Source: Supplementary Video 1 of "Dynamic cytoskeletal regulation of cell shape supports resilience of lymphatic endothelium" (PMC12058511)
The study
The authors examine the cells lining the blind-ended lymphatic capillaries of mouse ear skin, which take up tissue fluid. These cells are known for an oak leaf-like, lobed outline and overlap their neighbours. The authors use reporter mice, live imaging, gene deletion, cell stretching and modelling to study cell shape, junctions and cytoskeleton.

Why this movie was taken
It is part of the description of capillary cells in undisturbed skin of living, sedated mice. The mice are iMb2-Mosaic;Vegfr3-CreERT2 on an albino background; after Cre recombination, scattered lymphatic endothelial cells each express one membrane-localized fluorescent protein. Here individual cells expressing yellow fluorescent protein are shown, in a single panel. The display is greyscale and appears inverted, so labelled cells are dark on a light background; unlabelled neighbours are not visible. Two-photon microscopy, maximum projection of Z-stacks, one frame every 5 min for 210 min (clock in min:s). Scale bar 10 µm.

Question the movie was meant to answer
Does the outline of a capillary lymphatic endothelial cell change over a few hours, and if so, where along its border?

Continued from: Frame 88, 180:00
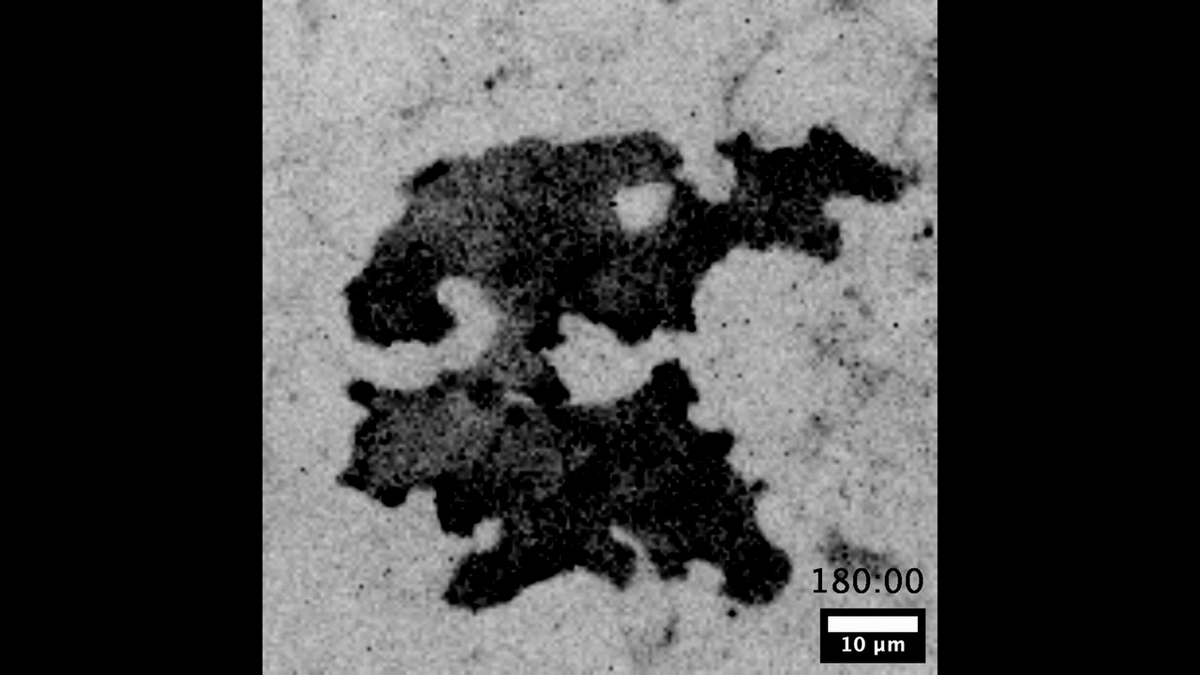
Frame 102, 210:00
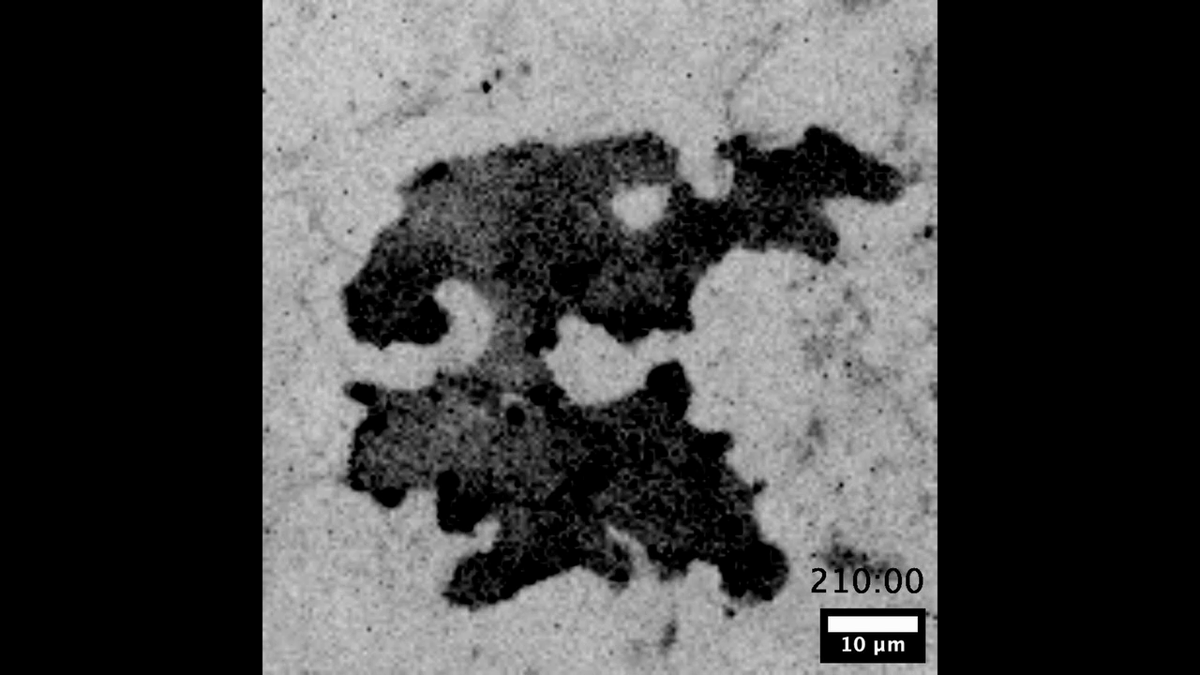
The endothelium ends the 210 min recording with the same plan of lobes, bays and pocket, while its edge is still being reworked at about the micrometre scale. The lower lobe tip at the mouth of the bulbous bay changes gradually from angular to a rounded knob. A pointed corner on the lower left flank blunts only near the end, and the lower-margin cleft widens to about 1.6 µm, close to its starting width, so border sites change independently. Local actin turnover and cortical tension could explain these, as could shifting overlap with unseen neighbours.

At the bridge, the oblique slit shortens, mostly by 195 min, and ends as a small pale spot above a distinct dense dot, probably folded or clustered membrane. Membrane still spans the bridge, so the slit was not the start of separation, but one cell or two touching cells remains unresolved. Signal falls again without clear loss of area, so slight lobe thinning is not counted.

Across the movie, the lobed contour is stable over hours, with remodelling confined to small stretches of border. Not all of it is back-and-forth: the entrance of the hooked bay has gone from about 1.4 to 3 µm and the mouth of the bulbous bay from about 1.2 to 3.2 µm. The two halves part by only about 0.6 µm and slide by about 1 µm, so tissue strain probably explains part of this, with the facing edges also retreating.

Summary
Capillary lymphatic endothelial cells form a thin wall that takes up tissue fluid. In other work, button-like junctions at the sides of their interlocking lobes anchor them, and fluid enters between the loosely overlapping flap tips [PMC7274196]. Here the YFP-labelled endothelium kept its blunt lobes, hooked and bulbous bays, pocket and bridge for 210 min, reshaping only short stretches of border. Some changes reversed: a lower-margin cleft narrowed from about 1.8 to 1.3 µm in 20 min and was back near 1.6 µm at the end, and the small lobe beside it thinned by 80:00, refilled by 105:00 and slimmed again by 160:00. Others lasted: the hooked bay's blind end filled by about a micrometre, mostly by 50:00. Its entrance pinched to about 1 µm near 30:00 and 110:00, then opened to about 3 µm from 175:00 on, and the bulbous bay's mouth widened from about 1.2 to 3.2 µm. Local actin turnover working against cortical tension and junctional anchorage probably contributes, as could moving neighbours. The upper half drifted about 2.1 µm and the lower about 1.6 µm in different directions, a relative shift of about 1.2 µm, probably tissue strain, which may explain part of the widening. Signal rose and fell without matching area changes, so it was not read as membrane gain or loss.

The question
Yes, the outline changes over a few hours, but only locally; its large-scale form lasts. After correcting for drift, the border at a typical point ends about 0.2 µm from where it began, and roughly one tenth of it ends more than 0.7 µm away. No major lobe appeared or disappeared, and labelled area stayed within a few per cent. The largest changes are at the openings of the two bays, seen by comparing 00:00, 30:00, 105:00, 160:00 and 210:00. Lobe tips and bay floors moved by similar amounts (about 0.2 µm standard deviation each, against about 0.1 µm between frames), so this cell gives no sign that one is generally more mobile.

The movie answers this partly. Persistence is clear, but most movements are close to the noise, signal varies, and projection can hide tilting or folding. Neighbours, junctions and actin are unlabelled, and this is one labelled patch, possibly two cells.

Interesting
1. A nearly enclosed pocket, about 6 µm across, persisted throughout behind a narrow membrane strip. It probably holds a neighbour's lobe, but could be an opening for fluid or immune cells. Confidence that it persists is high; its identity is uncertain. Multicolour labelling of neighbours with VE-cadherin, then electron microscopy of the same site, would test this.

2. A slit opened at the bridge between 95:00 and 105:00, just as the two halves moved slightly apart, and shrank to a small pale spot above a dense dot by 210:00. It could be a stretched or unfolded region, or a seam between two labelled cells. Confidence in the change is high, and low for its cause. Nuclear and junction labels with unprojected stacks would distinguish these.

3. The entrance of the hooked bay nearly closed twice and then stayed open, while the mouth of the bulbous bay widened progressively. Neighbours' lobes may grow into these gaps, or tissue strain may part their edges. Confidence in the widening is high, and low for its cause. Labelled neighbours with an actin reporter would show which edge moves first, and local Rho or Rac inhibition would test whether actin drives it.

